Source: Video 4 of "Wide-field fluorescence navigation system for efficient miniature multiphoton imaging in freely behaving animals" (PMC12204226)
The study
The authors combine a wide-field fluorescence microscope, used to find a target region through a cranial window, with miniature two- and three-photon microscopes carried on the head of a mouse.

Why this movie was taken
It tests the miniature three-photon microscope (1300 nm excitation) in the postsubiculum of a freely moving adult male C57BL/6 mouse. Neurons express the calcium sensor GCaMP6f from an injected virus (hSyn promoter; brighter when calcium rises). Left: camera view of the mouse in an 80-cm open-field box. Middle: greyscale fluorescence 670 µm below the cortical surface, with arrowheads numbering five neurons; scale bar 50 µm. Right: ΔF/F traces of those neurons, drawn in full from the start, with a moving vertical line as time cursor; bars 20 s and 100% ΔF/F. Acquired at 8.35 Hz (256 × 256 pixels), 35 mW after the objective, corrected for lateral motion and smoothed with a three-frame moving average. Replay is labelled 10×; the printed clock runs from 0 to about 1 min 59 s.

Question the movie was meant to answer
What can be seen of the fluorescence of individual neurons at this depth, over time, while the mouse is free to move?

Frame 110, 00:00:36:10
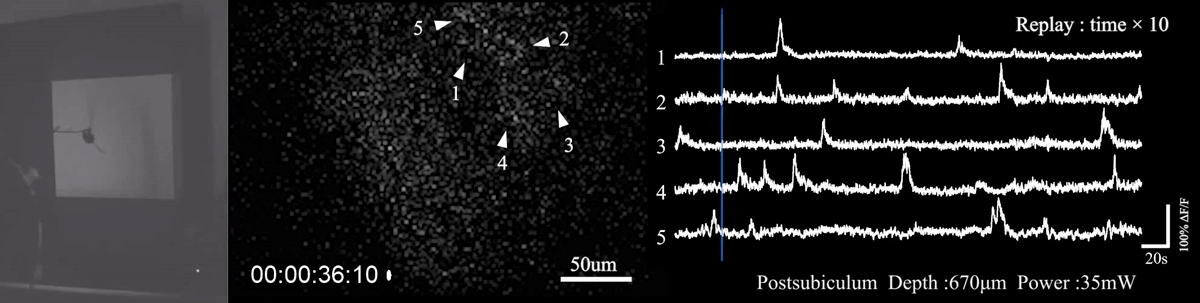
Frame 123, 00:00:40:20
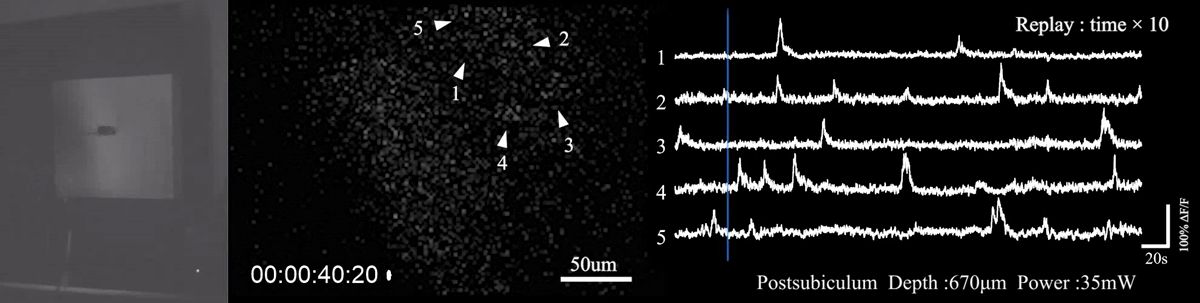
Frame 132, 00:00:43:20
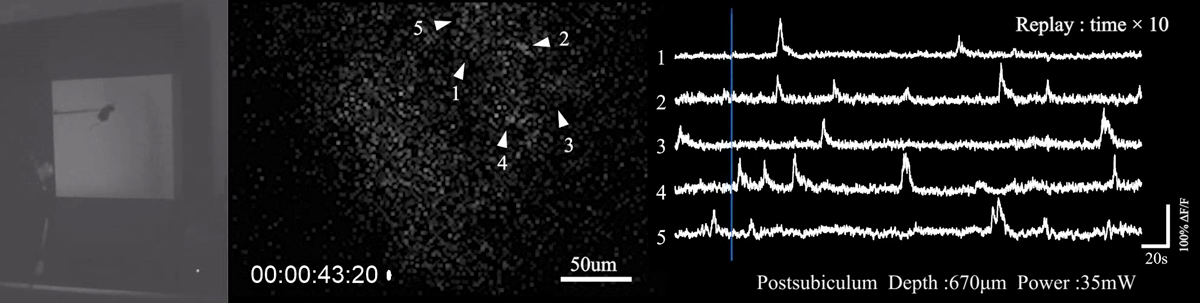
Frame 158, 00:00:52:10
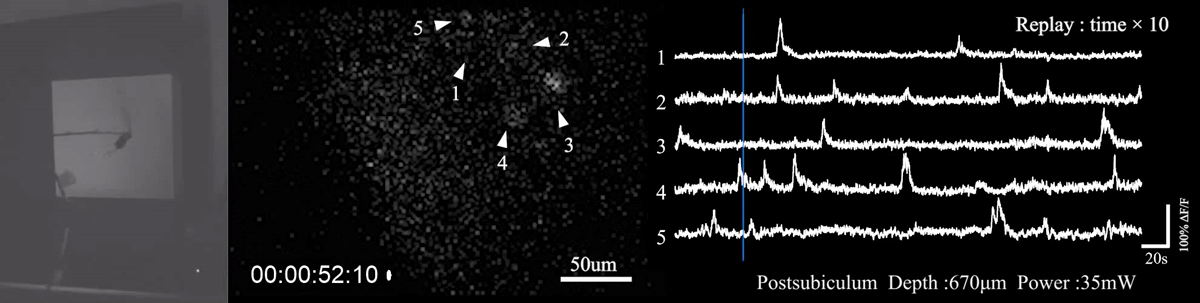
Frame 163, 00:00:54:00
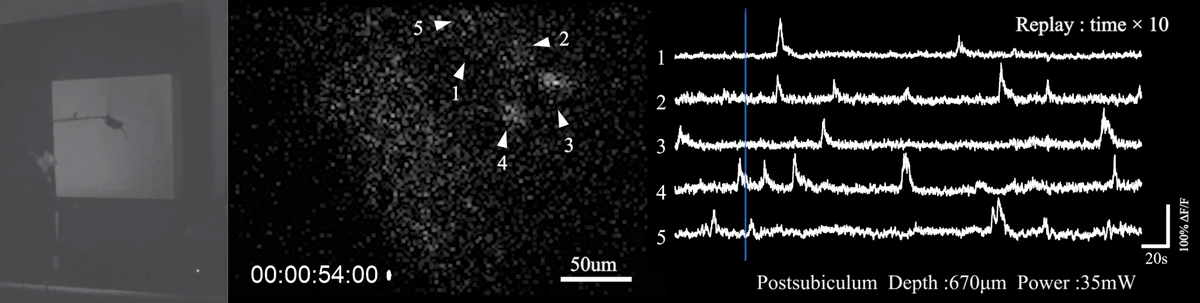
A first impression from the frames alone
Neuron 2 tends to become active a few seconds after neuron 5. Seen: neuron 5 peaks near 29-30 s and neuron 2's weak event comes near 37 s. Neuron 5's smaller event at 57-59 s is followed by a small neuron 2 bump near 65 s. Ahead of the final cursor, read from the time bar, neuron 5's double peak near 240-246 s is followed or overlapped by neuron 2's largest peak near 247 s, and neuron 5's peak near 280 s by a neuron 2 peak a second or two later. The order is 5 then 2 each time, while neuron 2 also fires without neuron 5 (near 78, 122 and 176 s). Inference: if real, this could be two direction-tuned cells crossed in the same order during a habitual turn, or a shared slow input reaching them at different delays. The lag varies from about 1-2 to 7 s, which suits behaviour-driven order better than a synapse. Two of the neuron 2 events are weak and were picked by eye.

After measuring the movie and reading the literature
Neuron 5-then-2 order is not established
In a six-minute recording from a roaming mouse, one brain cell was clearly active within 8 seconds after another in two of five cases and weakly in a third, and the statistical hint of an order comes from a single large episode, so no habit is shown.

The question is whether one postsubicular neuron (5) is regularly followed within seconds by another (2) while a mouse explores. Tests that would decide this, many more bouts and a head sensor, cannot be run here: there are five neuron 5 bouts, and the video covers two.

In the digitised traces, 3 of 5 neuron 5 bouts are followed by neuron 2 within 8 s. Two, near 240-246 and 279-281 s, are clear, but come after the imaging movie stops, so they cannot be checked in pixels. The third, at 37 s, is a faint, local brightening at soma 2, little above fluctuations at 7, 9 and 93 s that have no partner. The fourth claimed pairing, at 65 s, is noise: a quarter of all 8-s windows reach it and the soma image shows nothing local. The same measure gives 9 SD at neuron 2's real event at 78 s. Bouts at 58 and 327 s have no follower, the latter missed by the reader, and at least 4 of 7 neuron 2 events are unpaired.

The statistics are mixed. This pair is the strongest of 20. Alone it gives p = 0.002 (0.021 for the maximum when all shifts are used), and the mean-lag statistic survives correction over all pairs at p = 0.036-0.045; the maximum statistic does not (0.37-0.38). Neuron 2 never precedes neuron 5 by 10 s or less (0 of 7). Yet removing one bout, 232-262 s, takes the pair's own p to 0.18-0.31 on every statistic. Event counts dip below 0.05 only for 8-9 s windows, and never without the weak event. So the hint is mostly one episode. Absence is not shown either: a planted 5-of-5 sequence among neuron 2's unpaired events is only marginally detected (p = 0.02-0.09). In the paper's M1 movie, 11 of 90 directed pairs pass p<=0.005 uncorrected, with a lag window of about 10 s.

Bleed-through and motion do not make the early neuron 5 events, which are compact somata, with neuron 2 dark at the brightest. Cause is untested: heading was not measured. Postsubicular head-direction coding and pair coupling are established with spikes (PMC11001581), so a turn-based order would be ordinary.

The paper plots the traces (Fig. 8d); I found no order between cells in its text or supplement.

Verdict: two clear and one weak pairing in one mouse and one cell pair; a tendency is not established, and not excluded.

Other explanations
1. Two direction-tuned cells swept in the same order during turns (about 18%). For: most excitatory postsubicular cells are head-direction cells (PMC11001581); corrected mean-lag p = 0.036-0.045; neuron 5 leads in all 3 pairings. Against: neuron 5 fires alone at 57.8 and 327 s; no consistent turn was evident by eye in the two early bouts, where the mouse is a small blob (not measured). Heading is untested for all 5 bouts, and the two clear pairings have no video.

2. Shared slow input reaching the cells at different delays (about 7%). For: overlap at 240-250 s. The reverse lead 2>5 also has an uncorrected p = 0.035 at 0.8 s, which suits overlap rather than a fixed order. Against: no matching event in neurons 1, 3 and 4 there.

3. Motion or axial shift as the whole cause (about 4%). For: neuron 5 sits at the top edge, where registration leaves strips up to about 13 px, some near 29-32 and 60-65 s. Against: 30 and 58 s are compact bright somata. Untested for the late pairings.

4. Bleed between somata (about 1%). They lie about 57 px (roughly 40 um) apart and neuron 2 is dark at 28-32 s while neuron 5 is bright.

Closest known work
PMC11001581 (opened, passages), nearest: mouse postsubiculum, spikes; most excitatory cells are head-direction cells and pair coupling is preserved between wake and REM. Same: region, species, cell pairs. Differs: 100-ms bins, measured heading, large samples. What would be left as new is only a seconds-long order in one imaged pair, which is not established here.
PMC8970296 (opened, passages): miniature two-photon imaging with head-direction tuning of visual cortex cells; tracked heading, other region.
PMC10089923 (not opened, abstract opening): head-mounted three-photon imaging in visual cortex.
PMC5835142 (not opened, abstract opening): attractor dynamics of developing head-direction cells.

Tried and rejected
Fixed-band digitising let neighbouring traces intrude; replaced by connected-component tracing. My first family-wise test used raw maximum correlation only (p = 0.31); minimum-p and mean-lag versions were added and one statistic passes. My first planted control erased neuron 2's unpaired events and was too easy; the realistic one has low power. Heading by eye from the camera view: too small, early bouts only. Video 2 calibration: bar length was wrong at first, corrected in a check, and M1 with GCaMP6s differs in biology. Videos 1 and 3 are head-fixed and carry no paired traces.

